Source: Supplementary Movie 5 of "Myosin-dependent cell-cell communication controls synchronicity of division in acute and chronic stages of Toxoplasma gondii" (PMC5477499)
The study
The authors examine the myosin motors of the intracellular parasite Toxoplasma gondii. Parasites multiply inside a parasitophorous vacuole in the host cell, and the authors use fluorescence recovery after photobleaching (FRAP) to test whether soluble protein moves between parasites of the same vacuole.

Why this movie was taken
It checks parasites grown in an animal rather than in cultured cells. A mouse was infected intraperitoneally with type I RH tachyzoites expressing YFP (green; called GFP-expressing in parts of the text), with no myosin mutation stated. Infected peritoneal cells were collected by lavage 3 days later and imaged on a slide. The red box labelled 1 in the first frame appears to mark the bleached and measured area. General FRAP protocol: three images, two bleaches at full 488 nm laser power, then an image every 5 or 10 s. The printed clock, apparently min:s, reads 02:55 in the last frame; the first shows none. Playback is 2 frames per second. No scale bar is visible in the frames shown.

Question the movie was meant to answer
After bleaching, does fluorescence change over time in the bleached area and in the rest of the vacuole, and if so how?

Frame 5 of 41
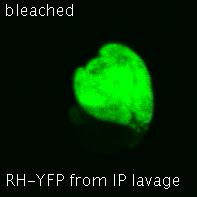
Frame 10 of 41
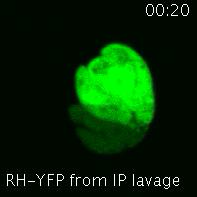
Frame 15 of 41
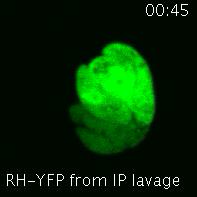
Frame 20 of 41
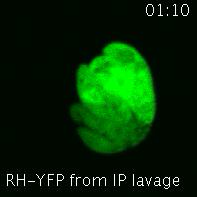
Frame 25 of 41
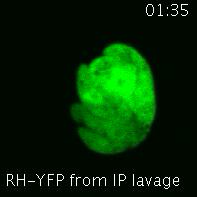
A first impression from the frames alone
The step in YFP moves one parasite inward: the unbleached bordering parasite leaves the bright group and joins the refilling group. Just after the bleach, the steep drop in YFP lies between the bleached bodies and the bordering parasite. By about 95-125 s (frames 25-31) that edge is nearly gone, and the sharpest step now lies on the other side of the bordering parasite, against the bright lobe and the centre. It stays there to the last frame. If all parasites were linked equally, the step should flatten in place. A step that moves suggests a small cluster, bleached bodies plus bordering parasite, that mixes faster internally than it exchanges with the rest. Such clusters could be sisters from recent divisions, with older links narrower or partly lost, but lineage is not visible. The bordering parasite was also dimmed at the bleach, so part of the match could come from its lower starting level. Saturation may exaggerate the second step, and cells overlapping in depth could also produce it.

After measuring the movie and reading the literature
Parasites in one cluster share protein unevenly
In one vacuole from a mouse, a parasite next to the bleached ones evened out with them sooner than with some brighter neighbours, which fits the uneven sharing already plotted by the same authors, although part of the sharp bright edge is a clipped-display effect.

Two limits come first. A quarter of this vacuole is clipped before the bleach, so the bright centre cannot be used. And there are no z-stacks or single-parasite bleaches, so cause, depth and ancestry are untested. All of this is one vacuole.

Tachyzoites in a vacuole are joined at their rear ends, and YFP flows between them. The first reader saw the sharpest edge pass the bordering parasite and inferred a small cluster. The change of side is real on the display and, on unsaturated pixels, against the right lobe: the bleached edge closes to zero (mostly clipped box), while the inner step stays at 0.16-0.19. The inner step does not travel, though. It exists from frame 5, because the bordering parasite lost 20% at the bleach.

Against the bright lobe the step is a display effect. It shrinks from 72 to 46 grey levels. A lobe that drains like the upper-left body and is cut at 255, fitted on late frames only, predicts the early ones with rms 6.5, against 18-23 for other references.

What remains is uneven linking. Fitted exchange with the bleached pool is 5.5 for the upper-left body, 3.5 for the bordering parasite and 2.0-2.25 (x1e-3/s) for right and top lobes; the ranges under box jitter separate the first two from the last two. This goes against my earlier view that equal later losses (0.18-0.19) meant equal links: the bordering parasite lost as much from a smaller difference. It also goes against the reader's cluster, because the fastest region does not touch the bleached bodies. Out-of-plane parasites could hold right and top up.

Elsewhere, the outer step closes with an inner one left in 3 of 4 wild-type vacuoles: growing in a 32-parasite rosette, fading in the 4-cell and ME49 vacuoles; a drifting BMDM vacuole does not show it. In 2 of 2 knockout vacuoles nothing refills.

The authors plot this kind of behaviour. In Supplementary Fig. 7d the ME49 neighbour meets the bleached parasite while two others stay higher; Supplementary Fig. 5b shows unequal donors; Supplementary Fig. 9 shows bradyzoites joined two by two. Fig. 6i shows our vacuole without regional traces. CAP and FRM3 mutants show stronger versions. What is left is one more case, from a mouse, of modest interest. Unclipped z-stacks with single-parasite bleaching would decide it.

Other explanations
1. Adjacent sister cluster (bleached bodies + bordering parasite only): about 10%. For: bordering link stronger than right/top. Against: the non-adjacent upper-left body is linked more strongly and ends at 0.63 too; bordering/upper-left ratio returns to its pre-bleach value (0.99 to 1.01); lineage invisible. 
2. Clipping and bleach dimming alone with equal links: about 15%. For: clipping predicts the lobe step out of sample; dimming made the inner step at frame 5. Against: unsaturated fitted rates differ and the right step does not decay. 
3. Depth overlap: right, top and centre may include out-of-plane parasites that drain late, mimicking slow links; compatible with the best explanation and untested. 
4. Drift/focus/acquisition bleaching: about 4 px drift registered, recorded total changes about 3% after the bleach; unlikely, though a clipped total is imperfect.

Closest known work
Nearest: PMC5477499 itself (opened). Same: one neighbour equalises with the bleached parasite while others stay higher (Supp. Figs 5b, 7d, 9). Different: not analysed in the in vivo lavage tachyzoite vacuole. 
PMC6785269 (opened): in WT-complemented vacuoles all parasites contribute in most cases; in CAP-null mainly one, usually the closest, with transfer between close basal ends (CLEM). 
PMC6372287 (opened): heterogeneous donor loss in FRM3-KO. 
PMC5375643 (opened): fast actin-dependent recovery in WT; no subgroup analysis in the passages read. 
PMC6147133: search result only. 
Left as new: only that one in vivo wild-type vacuole shows graded rates.

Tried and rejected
My first verdict, that the moving edge is only a display artefact and does not recur, was too strong: equal later loss is not equal linkage, and the unsaturated re-measurement found the side change in 3 of 4 other wild-type vacuoles. Mask registration failed, replaced. A check used a post-bleach reference for the rosette; corrected in a check. The two-source fit was poorly constrained; a one-source fit with jittered boxes replaced it. Final level below the vacuole mean was dropped as a test because clipping hides the true mean. In the MyoJ-KO the neighbour box touched the bleach ellipse (0.22 after bleach), so only its bleached and far boxes are informative.

